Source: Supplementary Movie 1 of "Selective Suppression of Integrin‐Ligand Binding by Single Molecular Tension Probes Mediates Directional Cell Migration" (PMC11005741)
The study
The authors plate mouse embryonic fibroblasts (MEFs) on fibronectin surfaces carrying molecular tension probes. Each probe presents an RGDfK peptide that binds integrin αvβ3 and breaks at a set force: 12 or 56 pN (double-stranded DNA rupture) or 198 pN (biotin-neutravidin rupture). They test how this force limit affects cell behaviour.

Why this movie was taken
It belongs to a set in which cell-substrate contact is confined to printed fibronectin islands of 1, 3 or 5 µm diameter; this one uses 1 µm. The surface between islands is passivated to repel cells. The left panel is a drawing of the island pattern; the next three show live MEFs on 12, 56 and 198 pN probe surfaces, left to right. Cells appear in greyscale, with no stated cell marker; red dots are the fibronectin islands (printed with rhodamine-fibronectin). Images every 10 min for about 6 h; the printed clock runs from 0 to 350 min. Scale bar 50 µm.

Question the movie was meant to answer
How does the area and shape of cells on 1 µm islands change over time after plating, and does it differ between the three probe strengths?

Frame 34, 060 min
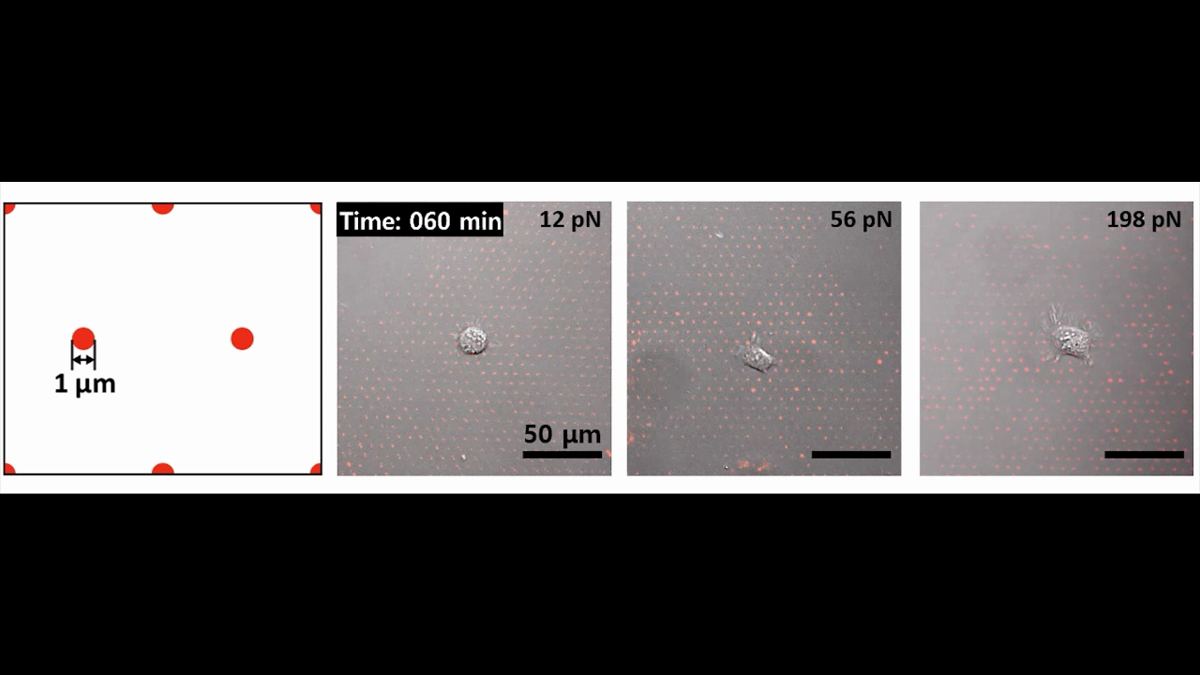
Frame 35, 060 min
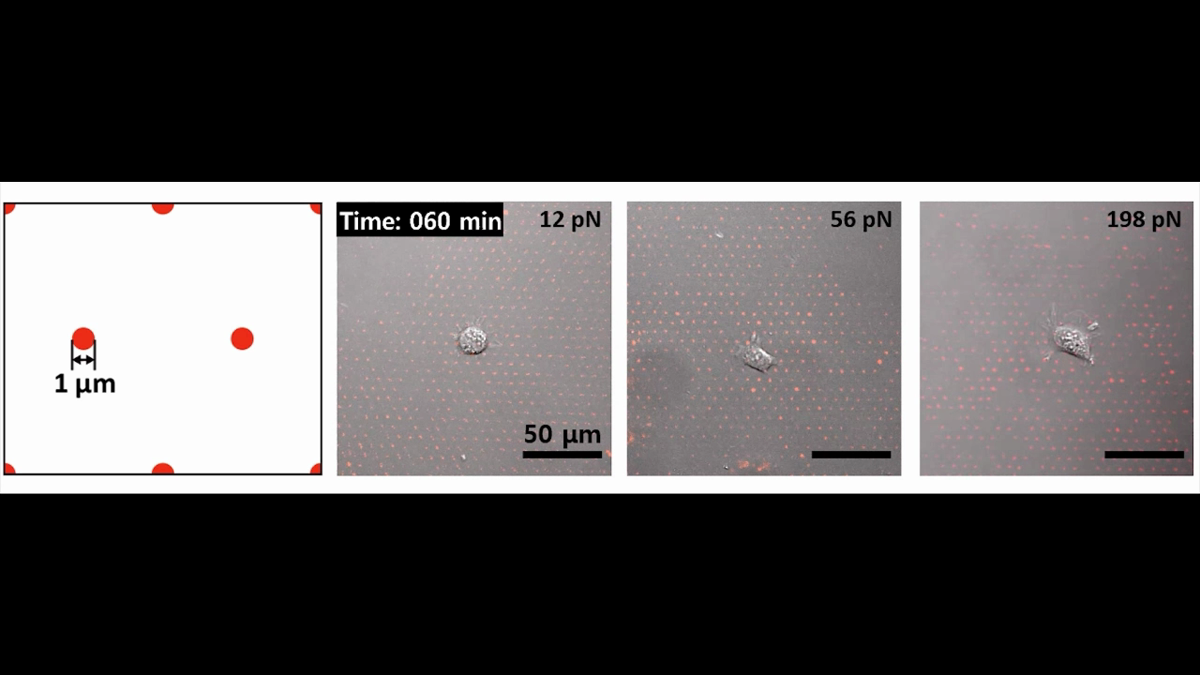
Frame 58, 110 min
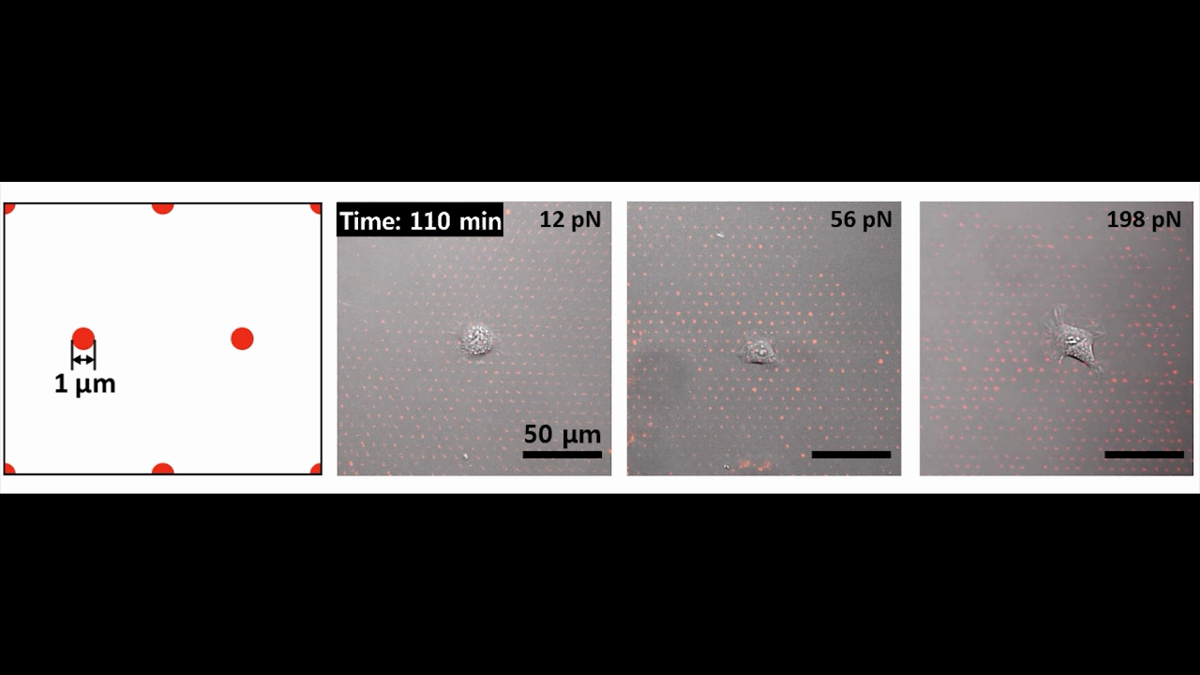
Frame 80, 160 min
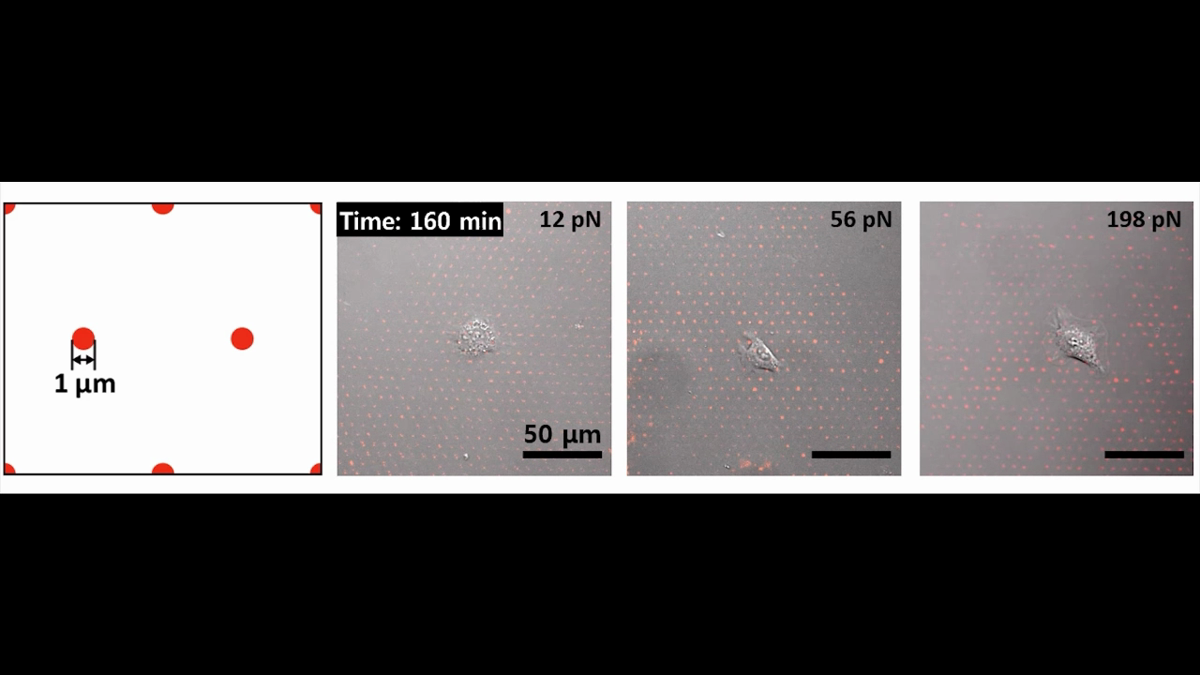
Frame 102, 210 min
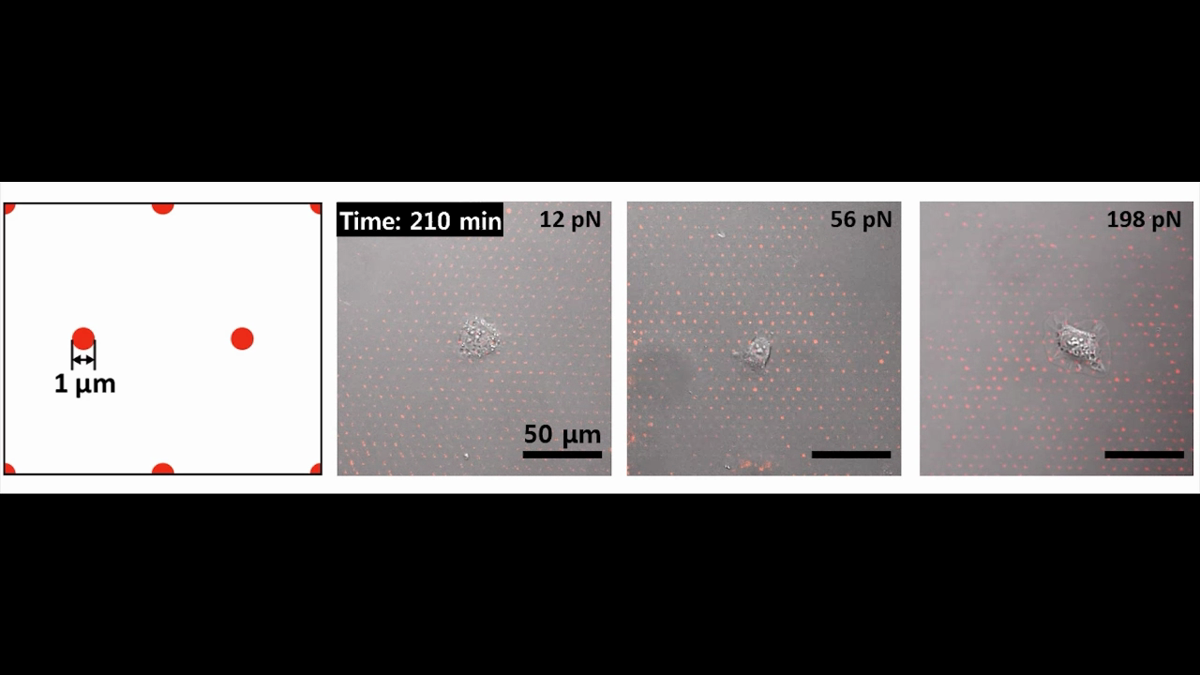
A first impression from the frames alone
Strands left when the sheet withdraws seem to act as a template for its return. Seen: the sheet breaks down to branched strands by about 60 min. Strands then multiply, thin membrane fills between neighbouring ones from about 80-110 min, and a nearly continuous lamella is back by about 200 min at a similar breadth. Inference: strands anchored on islands may preserve a memory of the former footprint, so that protrusion across the 6 µm gaps is guided and need not search again. Strong probes would then matter mainly for keeping these anchors during contraction.

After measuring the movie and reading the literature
Cell sheet retracts and refills between anchored corners
In one fibroblast on tiny adhesive dots the thin rim pulls back to ribs and refills more than once between a few lasting corners, but the new rim takes a shifted outline, so a "memory" of the old footprint is not shown.

What this movie cannot give comes first: nobody cut a strand, the membrane is not labelled, images are 10 min apart, and there is one cell per probe. So whether strands guide the returning sheet, and whether strong probes matter, is untested.

What is seen, in 1 cell: a smooth thin rim acquires ribs, breaks into strands and lobes by 50-60 min, and is nearly continuous again by frame 102. Traced area goes from 1245 to 776 to 1392 µm². The view drifts by 11 µm, which was removed on the island pattern.

Three results weaken the template idea. There is no single withdrawal: one sector keeps a convex sheet beside a bare strand, and the top gap empties and refills more than once. The footprint does not return: overlap with the first outline is 0.63, but 0.84 after sliding it 6.3 µm, about one island spacing. And of the two strands I could follow, one is a remnant of the sheet and the other grows about 11 µm from where it is first seen. In addition, individual ribs are lost between frames 57 and 102 in three of four sectors, and the frame 37-42 lobe rises from the body apart from the strand.

One result supports a weaker idea. All four corners of the refilled rim lie close to earlier strand tips, on average 2.1 µm away against 9.0 µm for rotated controls (traced by hand, not blind), and late webs hang between them. The coarse rib pattern also persists, but for frames 57 to 102 much of that comes from one strong sector: r drops from 0.57 to 0.31, barely above chance, when it is removed, and to 0.34-0.43 in two other settings. Because the islands stay put, they alone could hold the corners; resolution does not show strands sitting on islands.

The full sequence was seen in 1 of 3 cells at 198 pN. The 3 µm cell loses its rim to spikes but polarises instead of refilling; the 5 µm cell starts spiky.

The paper reports averaged area only, in Figure 2, Supplementary Figure 4 and the Movie 1 legend. Retraction fibres as a memory for respreading after mitosis are published, as are rim cycles over rib adhesions, gap bridging, and interphase retraction fibres whose tips slip. I infer ordinary rim cycling around a few lasting corners; what is new is only the setting, in one cell.

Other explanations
1. Strands as a memory of the former footprint: 10%. Against: shifted outline, rib turnover, f37-42 lobe apart from the strand, 1 of 2 followed strands new, no return in the 3 µm cell. For: corner and coarse-sector persistence.
2. Weak form, a few corners bias where the late web is strung: about 45%. For: 4 of 4 corners, late web. Against: the islands stay, so this cannot be told from rival 3.
3. Island geometry alone fixes the corners: about 45%; compatible with the best explanation. The 4 f102 corners lie 1.4-3.2 µm from an island, but random points have a median of 2.95 µm, and several f37 and f57 tips lie 3.8-6.6 µm away, so anchoring on islands is not shown.
4. All strands are new filopodia: 10%. The lower-right is; the upper-left rib lies inside the sheet at f13-21 and its tip stays at the old rim (y about 17) to f73.
5. Drift, focus or compression artefact: under 5%; drift corrected, changes regional.

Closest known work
Nearest: PMC7614879 (opened at passages). Retraction fibres act as a physical memory of interphase shape and guide daughter respreading into the mother footprint (citing earlier work). Same: strands left by withdrawal, then return. Differs: mitosis, MCF10A, and there the footprint is recovered.
PMC4167701 (opened at passages): in spreading fibroblasts filopodia shaft adhesions mature when the neighbouring lamellipodium cycles; first filopodia contacts often direct later lamellar adhesions. Same: sheet cycling over ribs in interphase. Differs: continuous fibronectin or gels, adhesion imaging at seconds.
PMC7511357 (opened at passages): lamellipodia and filopodia protrude over 4-16 µm passivated gaps, with protrusion-retraction cycles. Differs: HUVEC, ladder lines, T-plastin.
PMC10165398 (opened at passages): interphase HeLa rounding on partial de-adhesion leaves retraction fibres, whose tips slip, unlike mitosis; says mitotic adhesions stay to guide respreading. This speaks against assuming that interphase fibres keep a footprint. Differs: enzymatic detachment.
Left as new: only the setting, one interphase cell refilling a rim on isolated 1 µm islands.

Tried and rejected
Lattice aliasing of the drift correction: excluded by a wide search. Line kymographs: contaminated by islands and body texture, not used as evidence. Automatic sheet width: invalid where body detection fails; only rim positions used, checked against the montage. Island anchoring test: uninformative. Coarse angular persistence: largely carried by one sector for f57-f102, shown by removing it. Separating strand memory from the fixed islands: cannot be run. Probe-strength role: cannot be tested with 1 cell per probe. The faint lower margin at f7 and f21 is uncertain.

